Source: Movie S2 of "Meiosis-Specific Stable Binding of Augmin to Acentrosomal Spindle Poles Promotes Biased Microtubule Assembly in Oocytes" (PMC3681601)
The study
The meiotic spindle of Drosophila oocytes assembles without centrosomes. The authors ask what Augmin, a complex that recruits γ-tubulin to existing microtubules so that new ones form, does in this spindle, and whether it is regulated differently in meiosis and mitosis. They use live imaging, immunostaining and photobleaching in wild-type and mutant females.

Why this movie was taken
It follows chromosomes in a live oocyte in meiosis I from a wacΔ female, a null mutant lacking the core Augmin subunit Wac; a companion movie shows wild type. The only marker is Rcc1-mCherry, which reports the chromosomes (greyscale, one panel); microtubules are not labelled. Images are maximum projections of spinning-disc confocal sections 1 µm apart. The movie lasts 100 min over 101 frames, so about 1 min per frame (calculated). The frame is 30 µm wide, about 0.1 µm per pixel. No clock or scale bar is visible in the two frames checked.

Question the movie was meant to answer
How do the chromosomes move and where are they positioned over time, from around nuclear envelope breakdown onwards, in an oocyte lacking Wac?

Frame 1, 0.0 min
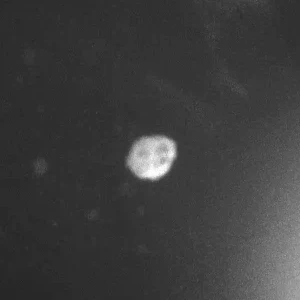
The chromosomes of this oocyte are still gathered in a karyosome, the single compact cluster in which Drosophila oocytes hold their meiotic chromosomes. Rcc1-mCherry, which binds chromatin, marks one rounded mass about 5 µm across, with a few dimmer pockets inside, probably regions with little chromatin. No separate chromosomes or projections extend from it, so the bivalents have not visibly begun to individualise.

In wild type, nuclear envelope breakdown exposes the karyosome to cytoplasmic tubulin. Microtubules gather around the chromosomes without centrosomes, and motors and crosslinkers bundle and sort them into a bipolar spindle. Kinetochore attachments and forces along the chromosome arms then balance to hold the bivalents near the spindle equator, while the small achiasmate fourth chromosomes can move toward the poles.

Augmin adds microtubules by recruiting γ-tubulin to existing ones. In fixed wac-null oocytes a robust bipolar spindle still forms with about the normal total amount of microtubules, because the kinesin-6 Subito recruits the γ-tubulin complex to the spindle equator; what is greatly reduced is recruitment at the poles (PMC6168254). So the movie asks whether a spindle without that pole-side nucleation can still move and position the chromosomes properly. Because microtubules are unlabelled, spindle forces must be inferred from chromosome movements.

The envelope is unlabelled too, and no nuclear boundary shows around the karyosome, so this frame alone cannot place breakdown. The compact shape fits a stage close to it, before strong spindle forces have reshaped the cluster.

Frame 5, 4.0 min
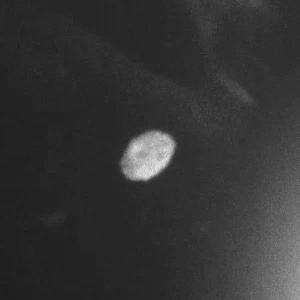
The karyosome is changing shape while remaining a single compact body: over these four minutes it lengthens modestly along one axis, from a nearly round mass to a smooth oval roughly 6 µm by 4 µm. It hardly travels, and no bivalent separates from it. The chromatin-poor pockets also become less distinct, so either chromatin is rearranging inside the cluster or the cluster is turning.

The cause is not reported by this marker. Early microtubules pulling or pushing on the chromosomes are one possibility; slight loosening of the chromatin, or a flattened karyosome rotating in the projection, would look the same. The wild-type companion movie urges caution: its karyosome also changes outline early on but stays about 5 µm across for nearly 20 min before the chromosomes stretch out. With tubulin unlabelled and the outline still smooth, this long axis should not be taken for a spindle axis, and nothing yet distinguishes the mutant from wild type.

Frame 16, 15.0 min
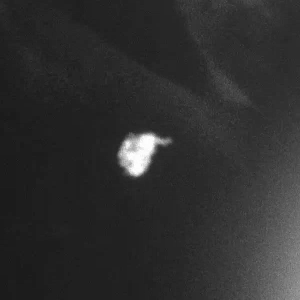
The karyosome gives way to local pulling: its smooth outline gains small corners at the two ends by 8 min, narrows by 10 min, and turns ragged at 11 min. By 15 min a thin chromatin arm nearly 2 µm long extends from one end, while the rest draws into a shorter, brighter mass about 4 µm across.

The arm grows from a corner that sharpened over several minutes, so probably a microtubule bundle or motor is pulling one chromosome region outward. It could be a fourth chromosome on a chromatin thread, as seen in wild-type prometaphase, or a bivalent's centromere or arm; Rcc1 cannot distinguish them. The mass covers about a quarter less area than at 8 min while brightening, so either the chromatin is compacting or the mass is turning edge-on.

This abrupt change, with corners and an arm that a passive turn would not make, is the first good sign of strong microtubule action on the chromosomes. Forces strong enough to deform chromatin evidently arise without Wac, but so far only one clear projection has formed, with no matching one opposite.

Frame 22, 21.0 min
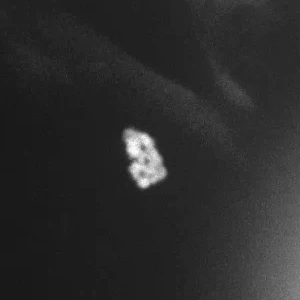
The chromosome cluster takes its arm back in, swings its long axis round and opens out. The arm keeps nearly its full length until 17 min, shrinks to a short spike at 18 min and a corner at 19 min, and is gone by 20 min. Its pull has probably been released or outweighed, letting chromatin tension or opposing microtubules draw it back; tilting toward the viewer could also shorten it.

Meanwhile the long axis turns steadily, by about 65° between 15 and 21 min or roughly 10° per minute, so it now lies far from the direction of the first, smooth elongation. The body becomes lobed, then lengthens from about 4 to 6 µm, and by 21 min has a notch in one side and three chromatin-poor gaps along its length. Either the whole cluster is rotating, or new forces are drawing it out along a different line, as when microtubule bundles are still being sorted into one axis. The bivalents or their arms are probably loosening from one another while still joined.

Without Wac, forces still reshape the chromosomes and may be settling on a direction, but this projection was not maintained. The cluster stays together, and its long axis need not yet be the spindle axis.

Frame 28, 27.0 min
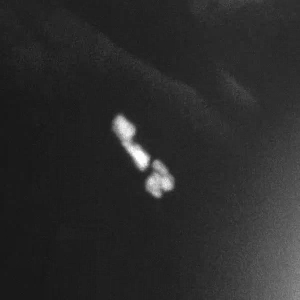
The chromosome cluster breaks apart along its long axis, the first time the chromosomes visibly separate. A waist tightens at 23-24 min, thins to a narrow bridge at 25 min, and becomes a gap at 26 min. One group then shows parallel rods lying roughly along that axis; by 27 min the other has stretched into a rounded body and a rod joined by a thin neck. The set now spans about 9 µm, up from 6.

Bivalents or small groups of them are probably being pulled apart as the links that held the karyosome together give way. The alignment makes this a stronger hint of the spindle axis than the earlier elongation. Homologues separating prematurely is possible, but the unequal groups do not show it, and a faint thread could still cross the gap.

Without Wac, forces are strong enough to split the cluster. Bivalents can also spread and regroup in wild-type prometaphase, so what matters is whether these come back together.

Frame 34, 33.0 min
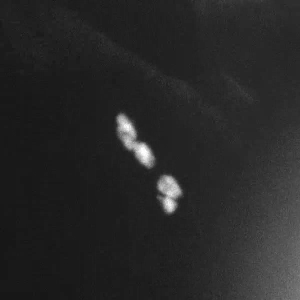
The chromosomes are still being redistributed along one axis: the middle body changes partners, and the gap seen at 26-27 min turns out to be temporary. By 28 min its thin neck to the outer rounded body has parted and it touches the lobed group. At 31 min all three form a chain, then by 32 min it pulls clear of the lobed group while staying joined to the outer body. By 33 min the new gap is about 1.5 µm, the lobed group has pinched into two bodies, and the set spans about 11 µm.

These reversals suggest bivalents under competing, changing forces, such as unstable kinetochore attachments or shifting microtubule bundles along the arms, rather than anaphase-like separation. A small dot projecting from the lobed group at 29-30 min may be a fourth chromosome or a centromere tip.

The persistent axis strengthens the case for a spindle axis. Without Wac, the chromosomes can regroup, but here they do not stay together; whether wild type holds them better needs the companion movie.

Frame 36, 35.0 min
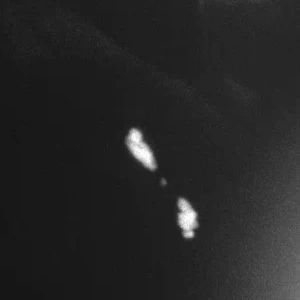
The far chromosome group is probably being pulled outward from its outer end, leaving a small chromatin body behind. By 34 min its outer tip has advanced about 2.5 µm, stretching the two-bodied group into a thin, jagged string; by 35 min the inner end catches up and the group shortens. A pull at the leading end, with trailing chromatin recoiling, fits that order better than a push from between the groups.

A faint hook at the string's inner end marks nearly the same place as the isolated dot at 35 min. About 0.6 µm across and on the axis, the dot is probably a fourth chromosome, though a torn or looped-out piece of chromatin is possible.

The other group shortens from about 6 to 5 µm as its bodies draw together, without retreating poleward. The main gap widens to nearly 4 µm, but this one-sided movement is not clear anaphase. Without Wac, strong forces along the axis persist, but balanced central positioning is not apparent here.

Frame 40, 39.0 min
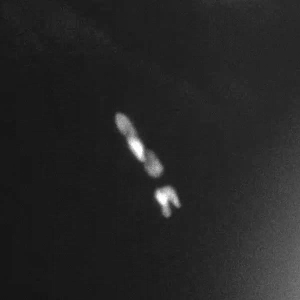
The far chromosome group reverses course and travels back toward the other, so its earlier outward pull was not a commitment to one pole. It moves roughly 2-3 µm inward, fastest after 36 min, and the main gap falls from nearly 4 to about 1.2 µm. By 39 min it forms a V with its apex leading and two arms trailing, as expected if an inward pull acts near a centromere, although rotation could expose this shape.

At 37 min a faint thread joins the dot to a pointed corner of this group, supporting a chromatin link between them. By 39 min the dot is no longer distinct, probably hidden by or joined to the other group.

That group meanwhile extends from about 5 to 7.5 µm into three aligned bodies, probably by overlapping chromosomes sliding apart. With only three large bivalents in this species, these bodies plus the V cannot each be an intact one; some are probably stretched or partly separated. Without Wac, the chromosomes still reverse and regroup, but keep rearranging.

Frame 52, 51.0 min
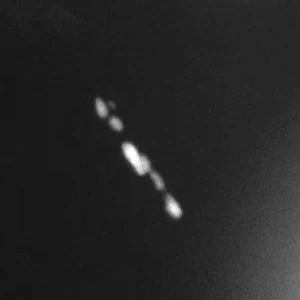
The chromosomes first rejoin and then spread farther apart than before, so their regrouping does not lead to stable central positioning. At 40 min the V-shaped group comes apart into a short body and a slim rod as it nears the others; by 41 min these have drawn together again and touch the rest. A crowded chain persists until 47 min, shortening from about 12.5 to 11 µm while its parts keep sliding past one another and changing order. Between 47 and 49 min the set starts to lengthen, and by 51 min it spans nearly 15 µm, with two bodies isolated at one end.

Microtubule forces are probably pulling outward in both directions, through kinetochores or along the arms, while a bright double body stays in the middle. Because the others lie at unequal distances instead of forming two matching sets, ordinary anaphase is unlikely. The several separate bodies, and the brief parting of the V, suggest stretched bivalents or, possibly, separated homologues.

A dot about 0.6 µm across leads the chain from 42 min, mostly clear of it until 46 min; a similar one lies beside the outermost body at 49-51 min, probably a fourth chromosome. Without Wac, alignment along one axis persists, but the oocyte is not holding its chromosomes together near the centre.

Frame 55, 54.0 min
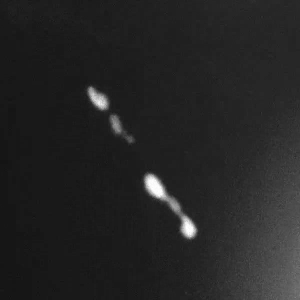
The chromosomes divide into two unequal groups as the bright body that had held the middle joins one side. In three minutes it moves about 3 µm toward one end, nearly in step with the outermost body there, at roughly 1 µm/min; the opposite end advances only about 1 µm. The set lengthens from nearly 15 to about 18.5 µm, with a main gap of roughly 3.5 µm.

That shared motion suggests an outward pull on linked chromosomes, or sliding of the microtubule bundles carrying them, since a thin chromatin bridge joins the two bodies at 54 min. Two faint dots face each other across the gap at 53 min, possibly fourth chromosomes or centromere tips; by 54 min only one is distinct, trailing a dim body of the other group.

Drosophila oocytes normally arrest in metaphase I until ovulation, and the groups differ in brightness and composition, so orderly anaphase remains unlikely, though homologue separation is possible. Without Wac, the spindle can still generate long-range movement, but this oocyte now has no large chromosome body at the centre.

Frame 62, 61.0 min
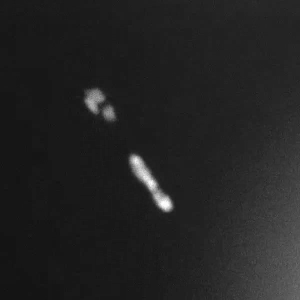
The two chromosome groups stay apart but each draws together, so the oocyte is no longer stretching the whole set outward. First the inner bodies of both groups stretch toward each other, cutting the main gap from about 4 to 1 µm between 55 and 56 min; they do not join, and by 57 min the bright one has pulled back by about 2 µm. Between 58 and 59 min the far end of the bright group recoils nearly 2 µm while its inner end stays almost still, and the thin, beaded bridge becomes a thick rod. An outward attachment has probably released, letting chromatin tension or microtubule sliding shorten the group.

The dim inner body of the other group then reverses, moving about 2.5 µm outward in two minutes to its partner. The gap reopens to 4 µm while the set shortens from about 18.5 to 15 µm, which tilting alone would not produce. A thin tip and then a dot at that group's outer end at 57-60 min may be a fourth chromosome or a centromere.

Without Wac, such local, unsynchronised reversals fit unstable attachments better than anaphase, and the centre remains without a stable chromosome mass.

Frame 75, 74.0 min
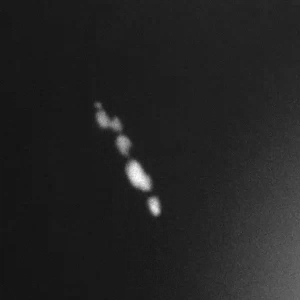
The two chromosome groups come back together, so their long separation was reversible, unlike anaphase. After 63 min the dim inner body leaves its partner and travels roughly 5 µm toward the bright group in about seven minutes, reaching it by 70 min. The main gap of about 4 µm closes, and by 74 min the chromosomes form a chain about 13 µm long. Inward forces have probably overtaken the poleward pull on this body, although tilt could account for some of the shortening.

Meanwhile a small dot lies beyond each end of the chain at 65 and again at 70 min. These are probably the two achiasmate fourth chromosomes, drawn toward opposite poles as in wild type, which strengthens the case for a bipolar axis without Wac.

The bright group splits, compacts, lengthens and splits again. At least four bodies larger than the dots remain, so some bivalents are probably stretched or their homologues separated. The gathering is therefore a chain in flux, not a stable central mass.

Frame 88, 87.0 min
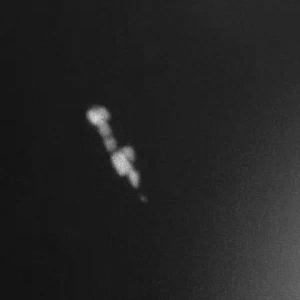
The chromosomes remain in a loosely connected chain, with bodies still shuttling between its ends instead of settling into one central mass. Leaving out the dots, the chain's length swings between about 8 and 12 µm, shortest at 86-87 min, without either holding a compact state or spreading as widely as before.

At one end, a small body touches and leaves the large bright body several times. It lies against it at 80-81 min, moves outward to leave a gap of about 2.5 µm at 84 min, then is back against it by 86 min. This back-and-forth fits attachments that repeatedly gain and lose the balance of force. A dot, probably a fourth chromosome, lies on the poleward side, well separated at 78-81 and 86-87 min and at other times touching or merged with this body.

At the other end, a ring-like body, perhaps looped chromosome arms, leaves its neighbours after 83 min and by 87 min lies beside the large body. The outer mass stays tethered by a beaded strand, probably stretched chromatin.

Without Wac, the shared axis persists, but chromosome positions along it do not. The opposite dot is last distinct at 77 min, so evidence for paired fourths is weaker from then on.

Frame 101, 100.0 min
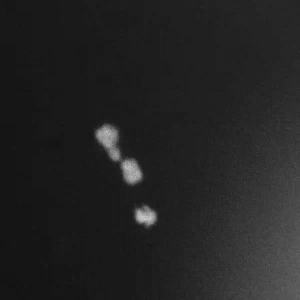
The oocyte splits its chromosomes again and ends the movie without gathering them at one central position. Within two minutes of the chain at 87 min, the small body at one end, probably joined by the ring-like body, moves outward and opens a gap of about 2 µm beyond the large middle body. This pair then separates, elongates and realigns until its parts lie side by side at 96-98 min, and by 100 min it is one compact mass. They may be homologues of one bivalent, or two bivalents, pulled unequally.

The gap widens to about 3 µm before narrowing back to about 2 µm. Between 99 and 100 min the opposite group's outer end recoils by about 2 µm, shortening the whole set from roughly 13.5 to 11 µm, probably as an outward attachment releases. A small dot lies beyond the outer pair at 95 min and in the gap at 99 min; if it is the same fourth chromosome, it is not held at a pole.

Three unequal masses remain along the persistent axis. So without Wac, directional force survives, but stable positioning never develops in this oocyte over 100 min. A general shortage of microtubules is an unlikely cause, since wac-null oocytes keep about the normal total; their γ-tubulin recruitment near the poles is what drops (PMC6168254). Probably too few microtubules grow from the pole side to push the chromosomes back to the equator or steady their attachments, which this chromosome-only movie cannot test.

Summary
Drosophila oocytes build the meiosis I spindle around their chromosomes without centrosomes. Augmin normally adds microtubules by recruiting γ-tubulin to existing ones; this oocyte lacks its subunit Wac. Rcc1-mCherry shows only the chromosomes, so spindle forces are inferred.

The chromosomes began as one compact karyosome (0 min), which lengthened slightly, put out and withdrew a chromatin arm (about 11-20 min), swung its long axis round and opened into a lobed cluster (21 min). It split at 26 min. From then on the chromosomes kept moving along one axis, probably the spindle axis, without settling. They separated and regrouped by 41 min, spread to about 18.5 µm by 54 min, and remained in two unequal groups at 61 min. These rejoined into a chain by 74 min, which split again after 87 min, leaving three unequal masses at 100 min.

Directional forces therefore arise without Wac. What appears lacking is a stable balance between them. Wac-null oocytes keep about the normal total of spindle microtubules but recruit much less γ-tubulin machinery to the poles (PMC6168254), so perhaps too few microtubules grow from the poles to push chromosomes back toward the equator.

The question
The movie answers the question clearly for this oocyte. After the karyosome breaks up, its chromosomes move back and forth along one axis, reversing direction and exchanging neighbours, and they never hold a common central position. The evidence is the single cluster at 0-21 min, the first split at 26-27 min, the reversal at 35-39 min, the wide separation at 54-61 min, the regrouping at 74 min and the three masses at 100 min. The rejoining argues against ordinary anaphase.

The wild-type companion movie shows which part is abnormal. Taking its frames as evenly spaced over 100 min, its chromosomes also stretch, split briefly and send small dots beyond both ends at about 23-50 min, but span at most about 10.5 µm, and from about 57 min they stay in one mass 4-5 µm long. Stretching and reversing are therefore normal prometaphase behaviour; the mutant differs in spreading nearly twice as far and in not gathering.

It answers only partly what Wac does. One oocyte of each genotype, without labelled microtubules, cannot show how typical this is or which force is missing. Nuclear envelope breakdown also cannot be timed.

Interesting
1. The axis is more stable than the chromosome positions, once it is found. The first elongation (0-10 min) lies about 80° from the later axis; the cluster's long axis then swings round between 15 and 26 min and stays within about 10° of its new direction until the last minutes examined. This fits earlier work in which bipolar spindles form without Augmin (PMC6168254). I am confident of the axis, less so that it marks two poles or that the swing is the spindle aligning. Imaging tubulin and a pole protein with Rcc1 in wac mutants would test this.

2. Chromosome bodies reverse locally and out of step, and one group recoils nearly 2 µm between 58 and 59 min. Individual attachments may be releasing while others hold. I am moderately sure; chromatin elasticity or bundle sliding could contribute. Tracking labelled centromeres and kinetochore microtubules would distinguish these.

3. At least four bodies larger than the dots appear by 74 min, although the oocyte has only three large bivalents, and dots lie beyond both ends at 65 and 70 min. Bivalents may be stretched or homologues separated, while the fourth chromosomes move poleward, as they do in wild type. I am unsure about separation and fairly confident about the fourths. Chromosome-specific FISH would identify both.

